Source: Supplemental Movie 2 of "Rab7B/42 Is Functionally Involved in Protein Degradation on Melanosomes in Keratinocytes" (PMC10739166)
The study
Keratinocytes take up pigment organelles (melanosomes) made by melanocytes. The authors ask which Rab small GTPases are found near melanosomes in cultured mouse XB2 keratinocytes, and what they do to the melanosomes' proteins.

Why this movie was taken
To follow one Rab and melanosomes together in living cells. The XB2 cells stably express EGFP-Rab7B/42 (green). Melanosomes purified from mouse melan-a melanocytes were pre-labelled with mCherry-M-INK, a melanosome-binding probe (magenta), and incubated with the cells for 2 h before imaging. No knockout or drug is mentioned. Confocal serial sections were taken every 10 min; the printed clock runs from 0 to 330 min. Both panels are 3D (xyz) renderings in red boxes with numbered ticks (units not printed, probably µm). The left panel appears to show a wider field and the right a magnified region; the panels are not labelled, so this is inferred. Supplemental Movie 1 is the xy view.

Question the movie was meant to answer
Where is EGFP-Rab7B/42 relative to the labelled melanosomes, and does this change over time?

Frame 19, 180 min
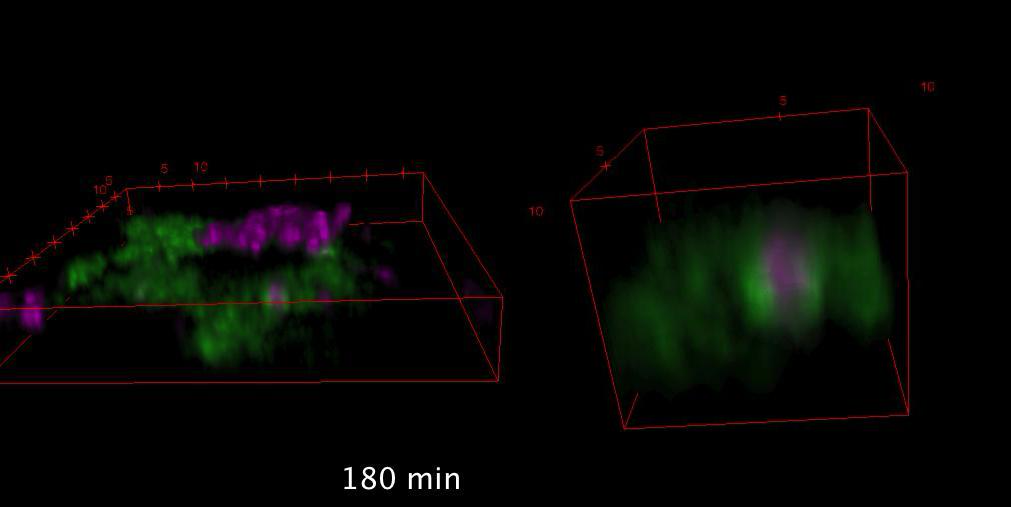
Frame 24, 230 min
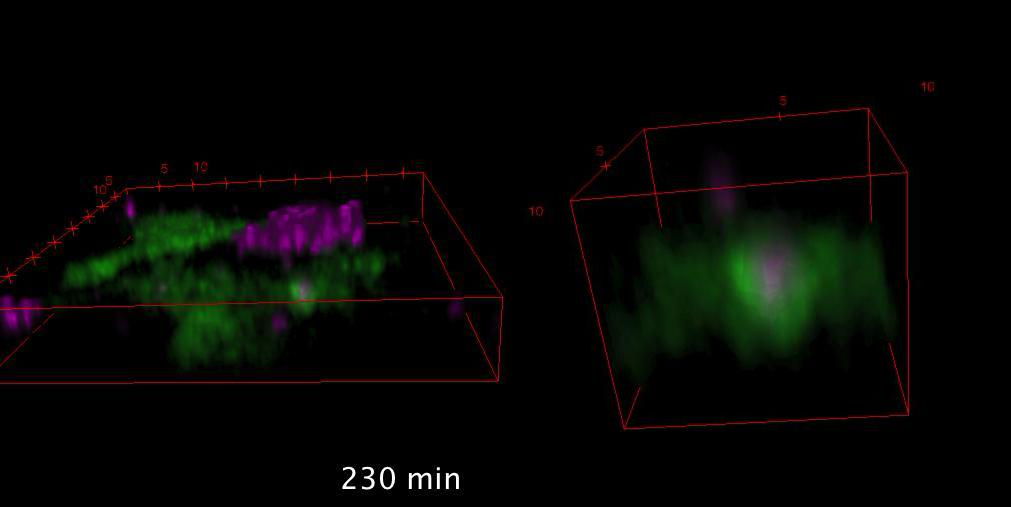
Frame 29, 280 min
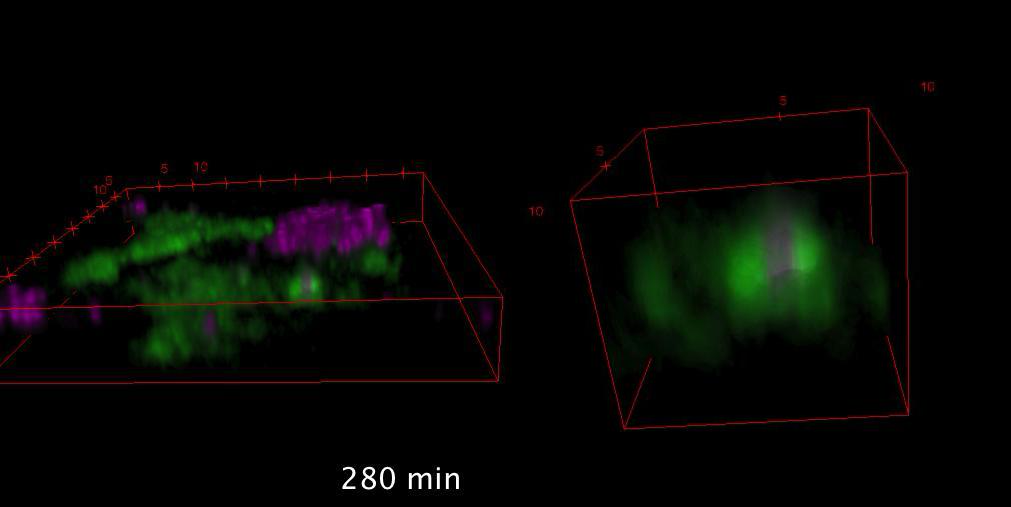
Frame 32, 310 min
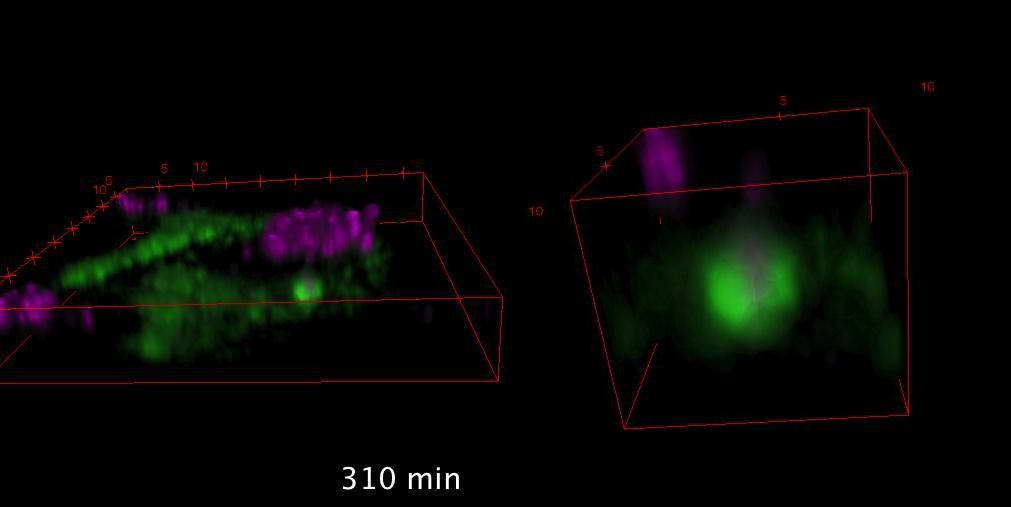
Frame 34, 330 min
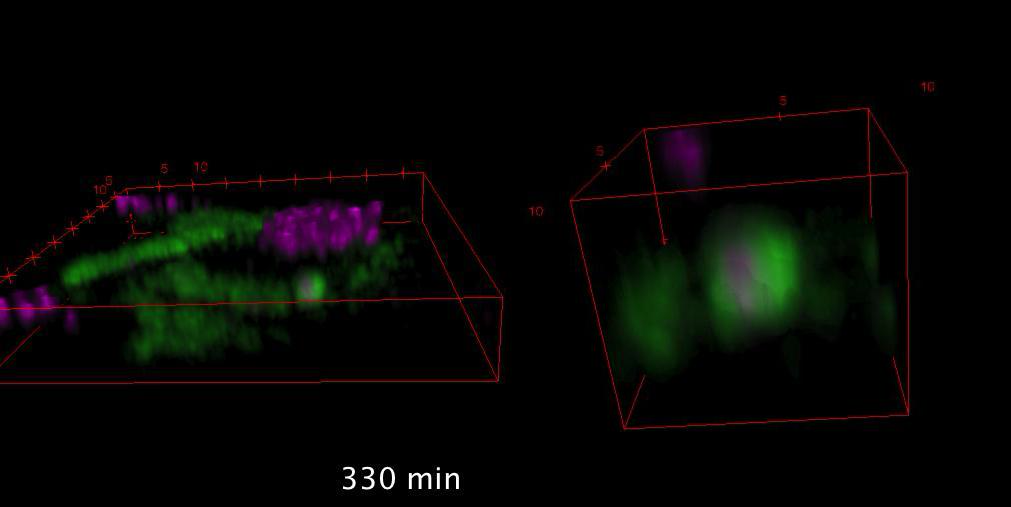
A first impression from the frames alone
The Rab7B/42 body outgrows the melanosome and becomes a lobed, nearly filled globe with the pigment off-centre. Frames: at 100-230 min the Rab signal is a fairly thin wall or cup, but from 260 min it forms broad lobes wider than the M-INK core. At 310-320 min it looks almost solid with the core displaced to one side. Knowledge: a GTPase on a single limiting membrane should give a shell. Inference: a filled lobe suggests packed Rab-positive vesicles, internal membranes, or a large endolysosome joined to the melanosome compartment. This is a different structure from the simple coat and could be a hybrid degradative organelle. Blur along depth could fill in a hollow shell.

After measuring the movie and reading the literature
Rab coat thickens unevenly around one engulfed melanosome
Around one of two measured pigment organelles in one cell, the Rab7B/42 coat brightened and thickened on one side late in the movie, but seen from above it stayed a hollow ring in every late frame except the last, not a filled globe.

Keratinocytes hold swallowed melanosomes in a membrane compartment that gains Rab7B/42. The first reader saw, in a side-on 3D rendering, the Rab signal turn late from a thin cup into a nearly filled globe with the pigment off-centre.

What cannot be tested here comes first. There is one cell, no LAMP1 or lumen marker in this movie, no raw stack, and one image every 10 min, so the mechanism is open. Of two Rab-ringed melanosomes measured, one changes and one does not.

The brightening is real and unsaturated. Supplemental Movie 1 shows the same melanosome from above, and it can be followed from 50 to 330 min. There it is a ring. Its centre-to-crest ratio is 0.06-0.56 in 8 of 8 frames from 250 to 320 min, like artificial rings placed in the same cytoplasm (at most 0.55) and unlike artificial filled discs (at least 0.79). Only the last frame, at 330 min, looks disc-like (0.97), with a green mass beside a bent core; one early frame also read as filled.

The body hardly outgrows itself. The crest radius stays at 5.3-5.4 px, and brightness alone takes the fixed-threshold diameter from 13.5 to 16.3 px, against 17.7 observed. Asymmetry and core offset show no trend, so the off-centre core is not a late event.

What remains is a one-sided widening. The thick side's half-maximum width rises from 6.3 to 8.2 px. It survives jitter of the track, and a shift test gives its minimum possible p, 0.034, but four single early frames were also 7.25 px or more. The thin side shows no significant trend.

My best reading, at about even odds, is Rab-positive late endosomes or lysosomes attached to a persistent shell. Rab7B/42 overlaps LAMP1 here, and Rab7 vesicles cluster on Dictyostelium phagosomes before apparent fusion. Against it, countable green spots near the body do not increase. A hybrid endolysosome is not excluded for the last frame. The unchanged mCherry signal says nothing about degradation, because mCherry outlasts M-INK cleavage in these cells.

The paper reports gradual accumulation, and Fig. 4 stops at 50 min. The late widening is visible in its movies but is neither plotted nor described. It is a small, single-melanosome extension of a known process; the filled globe is largely the product of side-on rendering and depth blur. Raw stacks of many melanosomes with LAMP1 and a fluid-phase tracer would decide.

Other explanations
1. Brightness plus depth blur as the whole explanation, about 25%. For: crest radius fixed; scaling gives 16.3 of the 17.7 px; early frames sometimes as wide. Against: half-maximum thick width rises and survives jitter. In either case it explains most of the enlarged, solid look in Movie 2. 2. Hybrid endolysosome with a joined Rab-rich side body or internal Rab-positive membranes, about 15%. For: frame 34 reads like a filled disc, with bent M-INK. Against: 8 of 8 frames from 26 to 33 are hollow, one frame only, no lumen or LAMP1 marker. 3. Rotation, or a change of focal section through a permanently lopsided shell, about 10%. For: asymmetry ratio constant, thick side changes direction. Against: total Rab signal rises about 1.5-fold (11,425 -> 16,958) with M-INK constant, although a single section would not measure the whole body. 4. Whole-field gain drift: unlikely; second melanosome flat, field median 46 -> 51.

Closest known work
PMC10739166 (source; opened): same object, gradual accumulation; the late one-sided thickening is not described. PMC13143211 (opened in passages): nearest process. Small GFP-Rab7A vesicles cluster around Dictyostelium phagosomes before appearing to fuse, making the coat uneven, while a 2xFYVE probe gives a smooth ring; differs in organism, Rab, cargo and time scale (minutes, not hours). PMC10379423 (review; opened in passages): keratinocyte melanin compartments carry LAMP1/CD63 and Rab7b; dynamics were not assessed in the fixed-timepoint work it cites; no lobed body. What is left as new: only a late, one-sided widening of the Rab7B/42 coat without enlargement of its crest radius, in one melanosome. Not opened: PMC3972680, PMC3200357.

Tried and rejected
Display saturation: none. First automatic track jumped off the melanosome before about frame 20; replaced by a continuous M-INK track checked by eye. Fixed-threshold size as proof of growth: rejected, brightness reproduces most of it. Half-maximum area of the largest patch: unstable, as the ring breaks into arcs. 3D area at 60% of peak: no growth; 3D core offset: unstable because the brightest point switches lobes. Vesicle counts near the body: no rise. Late core displacement: no trend. Constant mCherry as evidence of no degradation: withdrawn, because the paper shows that mCherry survives M-INK cleavage. Rank-test p values treat frames as independent; the circular-shift p of 0.034 is the fairer one.

